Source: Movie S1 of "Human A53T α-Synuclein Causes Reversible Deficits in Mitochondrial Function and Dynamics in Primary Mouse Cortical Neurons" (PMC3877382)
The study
The authors culture cortical neurons from embryonic day 16 mice that express human A53T α-synuclein, a mutation linked to familial Parkinson's disease, and from wild-type littermates. They compare mitochondrial transport, shape, membrane potential and respiration, and test the drug rapamycin.

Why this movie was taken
It is the wild-type recording, shown alongside one from an A53T culture and one from an A53T culture given rapamycin. It shows an axon in a live wild-type culture, with no rapamycin mentioned; the text points to neurons at about 7 days in vitro. The bright signal is most likely DsRed-mito, a transfected red fluorescent protein that labels mitochondria, shown here in grey. Single panel, confocal time-lapse at 37 °C, 101 frames, 8 s apart according to the caption (about 13 min in all). No clock or scale bar is printed; the scale and the direction of the cell body are not given.

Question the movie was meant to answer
Do mitochondria along a wild-type axon change position during the recording and, if so, how many, in which direction and how fast?

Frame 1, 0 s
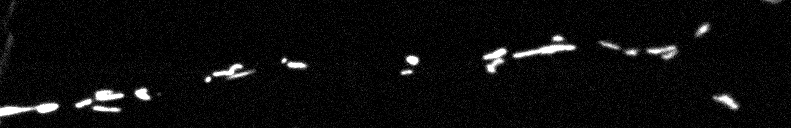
A wild-type cortical axon keeps its mitochondria spaced along its length, where they supply ATP and buffer calcium far from the cell body. Only the mitochondrial matrix is labelled, probably by DsRed-mito, so the axon's membrane and its microtubule tracks are invisible, and the row of organelles traces its course. In other neurons, kinesin-1, coupled through Miro and TRAK adaptors, carries mitochondria toward the axon tip, dynein carries them back, and anchors such as syntaphilin hold many in place. At any moment most are usually parked, while a minority run at roughly 0.1 to 1 µm/s. The recording tests how that balance looks in a healthy axon, as the reference for A53T α-synuclein.

At the start, the mitochondria are separate rods and short ovals, with one longer tubule, grouped in clusters with empty stretches between them. In the enlarged cluster, a slim rod lies beside a thicker body that may be two overlapping or one folded mitochondrion; signal saturation hides which. Side-by-side organelles and the diverging pair at one end suggest a branch or a second neurite. One frame cannot separate docked from moving mitochondria, and without the cell body's position, any later movement cannot be called anterograde or retrograde.

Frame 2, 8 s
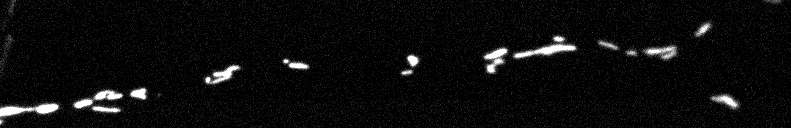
The axon is moving one mitochondrion past its parked neighbours. The slim, dimmer rod lay beside the bent end of a thicker mitochondrion. It now lies under the other end, its tip close to the small round one, having travelled most of its own length away from the diverging pair in 8 s. If the rod is a typical 2-3 µm long, that is a few tenths of a micrometre per second, in the range of motor-driven microtubule transport and too directed for jitter. Kinesin or dynein could be pulling it, since axon polarity is unknown.

The thicker mitochondrion and the round one stay nearly in place, so the axon itself is not sliding; they are probably tethered or lack engaged motors. The contact could be overlap rather than fusion, as both bodies saturate. Elsewhere most mitochondria hold position, with only small shifts and shape changes in the crowded clusters farther along the rod's direction of travel.

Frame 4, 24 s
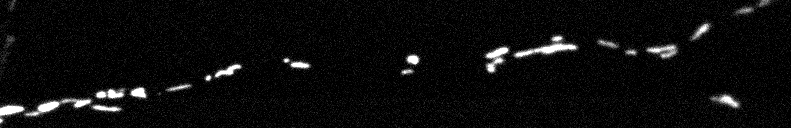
The slim mitochondrion keeps running in the same direction, covering about four-fifths of its length every 8 s without an obvious pause. It passes the small round mitochondrion and is alone in the gap by 24 s, while the round and thicker ones stay behind. It leaves as a single rod of similar length, so the earlier contact was overlap rather than fusion, and parked organelles did not block it. Such a steady run suggests one motor type, kinesin or dynein, dominating, probably on a microtubule beside the anchored organelles.

Traffic is not limited to this rod. In the crowded cluster ahead of it, a thick mitochondrion slides about half its length away from the rod by 16 s and is back by 24 s, a reversal that suggests opposing motors or an elastic tether. Slim mitochondria appear between the brighter bodies there, but overlap makes their identities uncertain at 8 s sampling. At the far end, a dim mitochondrion has come in from the edge of view, apparently travelling the same way as the rod, although a focus change could contribute. Most others remain stationary.

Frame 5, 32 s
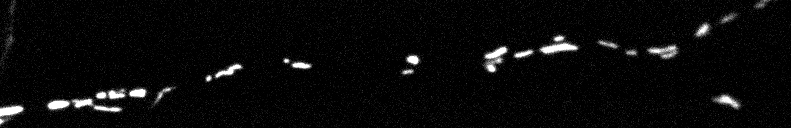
The axon now carries cargo in both directions. In the crowded cluster, one thick mitochondrion advances about half its length toward the approaching slim rod, while its equally bright neighbour stays put, so this is transport and not drift of the axon. A dim rod between them is no longer separately visible; it may have moved on or be hidden under a brighter body.

The slim rod keeps its original heading but covers only about half to two-thirds of its length and is now bent, its leading part angled down toward the lower row. It may be slowing while motors at its front pull it onto another microtubule. At the far end, the dim mitochondrion advances the same way as the rod, supporting real entry over a focus change.

The longer tubule now shows a gap, leaving two pieces. That could be fission, or two mitochondria end to end pulling apart. Most others remain parked.

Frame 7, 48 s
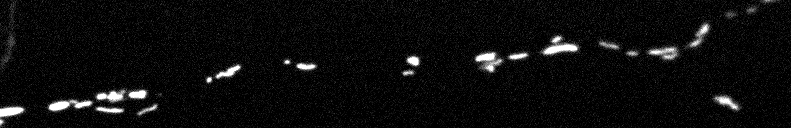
The slim mitochondrion stops its run beside the crowded cluster. It enters the lower row by 40 s, then barely moves by 48 s, supporting the earlier suggestion that it was slowing and changing track. Loss of motor engagement, an anchor or crowding could each halt it, and the pause may be brief.

Meanwhile, other mitochondria start or continue moving. In the group midway along the axon, a thick mitochondrion slides in the slim rod's former direction, mostly between 40 and 48 s, while the body beneath it stays put, which rules out axon drift. At 40 s it looks pinched, then compact again, more likely two overlapping organelles than completed fission. The rod behind it creeps the same way.

At the far end, the dim mitochondrion reaches a brighter parked one at 40 s and appears to emerge beyond it by 48 s, about one body length per 8 s. Two more dim ones follow from the edge of view, so several mitochondria are entering one way past a parked organelle; whether the flow is sustained cannot be told yet.

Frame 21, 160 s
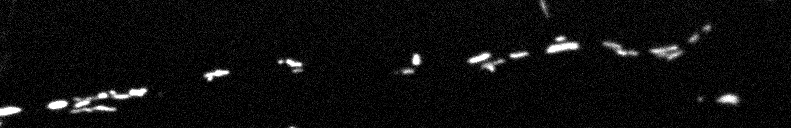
The axon is now clearly running traffic both ways. Two small, dim mitochondria cross the gaps beyond the crowded cluster against the slim rod's original heading, up to about two body lengths per 8 s while moving. From 144 s, one pauses beneath a parked mitochondrion; the other pauses in open axon, then appears to reach the next parked pair by 160 s. Stopping thus needs no crowding; motor disengagement or local anchoring could explain it.

In the cluster, the slim rod leaves its stopping place by 72 s and lines up with the lower mitochondrion. A dim body emerges past that one in the old direction from 128 s, so the rod has probably resumed slowly, though overlap hides its identity. An elongated mitochondrion slides up to a thick neighbour by 128 s, stays in contact, then slides partly back by 160 s. That suggests a switch in motor dominance or a tether pulling back.

At the far end, the followers run past the parked mitochondrion by about 104 s, and none is seen entering after them, so this was a burst. Off the main row, the isolated mitochondrion sheds a small dim body at 128-144 s, which moves off; fission or the parting of an overlapped neighbour could explain it. Most larger mitochondria remain parked.

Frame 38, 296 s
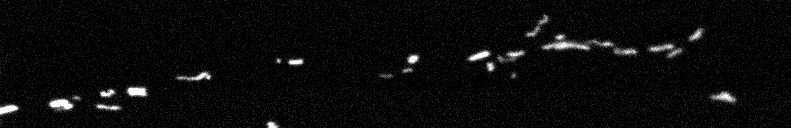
The axon redistributes mitochondria within its clusters while still carrying traffic both ways. In the crowded cluster, the dim body that is probably the slim rod runs beneath a thick mitochondrion, reaches the one at the edge of view by 216 s and is then lost. Two elongated mitochondria, which had lain between the thick ones, end up pressed against opposite neighbours. Each probably overlaps its neighbour, though saturation cannot exclude fusion. The lower rod and bent upper body between them stay parked, ruling out axon drift.

The mitochondrion paused beneath a parked one restarts at 168 s and is lost at the next pair by 192 s. Another leaves the cluster at about 192 s the same way, covers about two body lengths in its fastest 8 s, then decelerates and stalls by 280-288 s, short of that pair. Meanwhile, a tubule creeps in the slim rod's old direction past a stationary small body, perhaps because motors pull against a tether. Farther back, another thick tubule lengthens by about half from 200 to 224 s, by stretching or by sliding off an overlapped partner.

Two mitochondria descend a side process, from 160 s and about 200 s; the first halts near the main axon. The small body shed by the isolated mitochondrion reaches the main row by about 248 s. Both suggest branches or crossing neurites.

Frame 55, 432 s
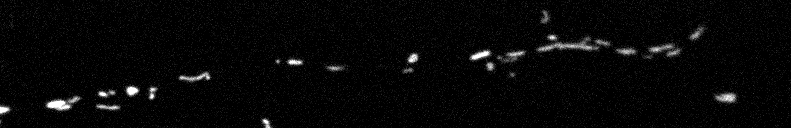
The axon takes in a mitochondrion from the side process and sends it on a long run toward the crowded cluster while most neighbours stay parked. The mitochondrion that had halted there leans toward the main row by 360 s and appears on it as a stretched, dim rod at 384 s. It slips past a thick mitochondrion by 400 s, lingers at the small parked pair around 408-416 s, then covers two or three body lengths in 8 s before slowing. Motors probably re-engaged after a brief obstruction or tether. Its path supports a true branch joining the axon, though tightly apposed neurites are possible.

In the opposite direction, the faint mitochondrion that had stalled restarts by 312 s, passes the small pair by 328 s, pauses again in open axon and reaches the midway group at about 384 s.

In the crowded cluster, an elongated mitochondrion emerges from beside one thick body at 312 s and parts from it by 368 s; by 384 s two small stacked bodies occupy its place, through fission, bending or a change in orientation. A slim mitochondrion becomes distinct beneath the other thick body by 424 s. These partings favour overlap over lasting fusion. Another faint mitochondrion appears off the main row at 392 s and reaches the edge of view by 400 s.

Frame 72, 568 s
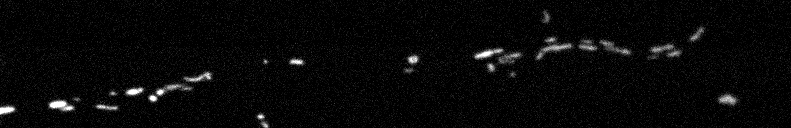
The axon brings two opposing mitochondria together on one stretch without their thick neighbours moving. The 432 s runner rests in open axon until 456 s, passes a parked pair at 472 s and waits by that pair's small body, itself creeping the same way, from about 496 to 528 s. It then moves on beneath the curved tubule and slows near two bright bodies by 560-568 s. From the other side, a faint mitochondrion leaves the one at the edge of view by 520 s, threads the cluster at a body length or more per 8 s and emerges beside those two bodies by 560 s. At 568 s they form one long shape, most likely overlapping as they pass; fusion is unproven. Opposing motor drive on parallel or shared microtubules would explain this.

In the cluster, an elongated mitochondrion lies over the bent upper body's place at 456 s, slides against the thick neighbour by 480-496 s and leaves only a small body behind by 504 s. Beyond that thick mitochondrion, the two stacked bodies have become one; at 512-520 s another body reaches it from the thick one, and at 528 s two compact bodies and a dim tail are there. Mitochondria thus probably pass beneath one another in steps.

Farther back, the long tubule shows a gap from 520 s, through fission or the parting of abutting mitochondria.

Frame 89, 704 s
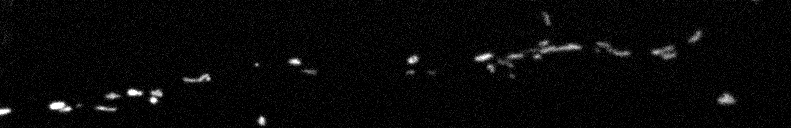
The axon again shows opposing mitochondria passing each other. The pair that met at 568 s part by 576 s: the cluster-bound runner goes on to a thick body and is lost against it by 600 s, while the faint one passes the curved tubule and crosses the long empty stretch, at up to about two body lengths per 8 s, to the small parked pair by 656-664 s. Their meeting was therefore overlap or at most brief contact.

At that pair, it crosses another dim mitochondrion around 664 s. That one had left the midway group by 584 s and waited near the pair from 632 s. It now runs toward the crowded cluster in uneven steps, from about half a body length to two per 8 s, and reaches the next parked mitochondrion by 704 s. The opposite traveller only creeps onward. Brief motor detachment or tethering could make both uneven.

In the cluster, a slim mitochondrion appears on the far side of that thick body at 664 s and separates by 696 s. It may be the lost runner emerging from beneath, with fission as an alternative.

Dim signal bridges the long tubule's gap from about 600 s, and the bridge is gone again by 696 s, favouring sliding segments over simple fission. Most large mitochondria stay parked.

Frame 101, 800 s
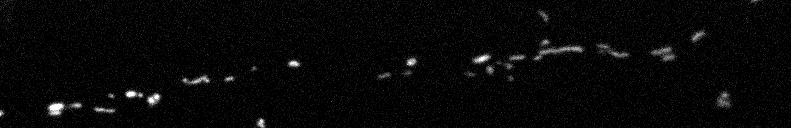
The axon keeps sending small mitochondria toward and through the crowded cluster while most large neighbours stay docked. One exception is the large mitochondrion at the edge of view, which slides almost wholly out of sight at 712-720 s. The uneven runner from 704 s lies beneath its parked neighbour until 720 s, passes it and touches the curved tubule by 760 s. By 784 s it has backed off by most of its length and stalls, perhaps because the opposing motor briefly won or a tether recoiled.

Inside the cluster, an elongated mitochondrion pulls away from 768 s and reaches the thick mitochondrion by 800 s. It thins while moving and compacts on arrival, as expected if motors pull on its front. The small body left behind lies where one stood before the mitochondrion arrived, so it was probably overlapped rather than produced by fission.

A dim mitochondrion leaves the midway group by 744 s, creeps until 768 s, then passes beneath the small pair at 776-784 s and slows beyond it. The creeper from 704 s had reached that group by 736 s and probably stays there, so this is likely a different organelle, though the two could have exchanged places unseen.

By the recording's end, a mobile minority has travelled both ways in stop-and-go runs. Without a scale or cell-body direction, its absolute speed and its anterograde share remain unknown.

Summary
The axon keeps most of its large mitochondria parked in scattered groups while a small, mostly dim minority moves between them. Known motors, kinesin-1 and dynein, could supply the movement, and anchors the parking, but none is visible here. From 0 to 40 s a slim mitochondrion ran past docked neighbours at nearly one body length per 8 s, paused at the crowded cluster, and probably left through it by 216 s. A burst of three entered at the far end between 24 and 104 s. Four mitochondria ran the opposite way, starting at about 112, 120, 192 and 520 s. One mitochondrion came down a side process, joined the main row at 384 s and reached the cluster by about 600 s, meeting an opposing traveller at 560-568 s and parting from it by 576 s. That traveller went on to the small parked pair, where it crossed another at about 664 s. Runs were broken by stalls and brief reversals. Contacts usually ended in separation, favouring overlap over lasting fusion. The kymograph cuts across the axon, so it gives no transport speed. It shows the parked tubule persisting for 800 s while its small companion leaves the sampled line near 330 s, reappearing briefly. Parked mitochondria that hardly move also lose about half their signal, so the dimming is at least partly bleaching.

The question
Partly answered. Mitochondria along this wild-type axon do change position, in both directions. I could follow about eleven long runs on the main row, seven toward the crowded cluster and four away from it, a minority of the organelles present; some may be the same mitochondrion restarting. A mobile minority fits other cultured cortical axons, where about 25% were motile (PMC4930613), but the counting rules differ. Typical moving steps covered about one to two body lengths per 8 s, with a fastest step of two to three. If the slim rod is 2-3 µm long, that is about 0.2-0.5 µm/s, with the fastest near 0.6-0.9 µm/s. Absolute speed and the anterograde share remain unknown, and one axon cannot stand for the genotype.

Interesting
1. Parking sites outlast the traffic. The larger members of the two small groups flanking the long empty stretch hold position from 0 to 800 s, and several runners pause beside parked mitochondria; one small companion slowly creeps away. These could be presynaptic or anchoring sites. The persistence is clear, the cause a guess. Co-label synaptophysin and syntaphilin, then deplete syntaphilin.

2. Mitochondria touch, slide and part, as at 216 s and after 568 s. Most contacts are probably overlap, but brief content exchange is possible. Photoactivate matrix GFP in one partner and see whether it spreads to the other, using faster, unsaturated imaging.

3. Parked mitochondria change shape without travelling. The tubule beside the sampled line lengthens and thins between about 200 and 224 s. The isolated mitochondrion off the main row sheds a small body at 128-144 s, and goes from a rod to a rounder body by 800 s. The changes are clear. Fission, motor pulling, a parting neighbour, tilt, focus or light damage could explain them. Compare z-stacks at lower light dose with a Drp1 label and a membrane-potential dye.

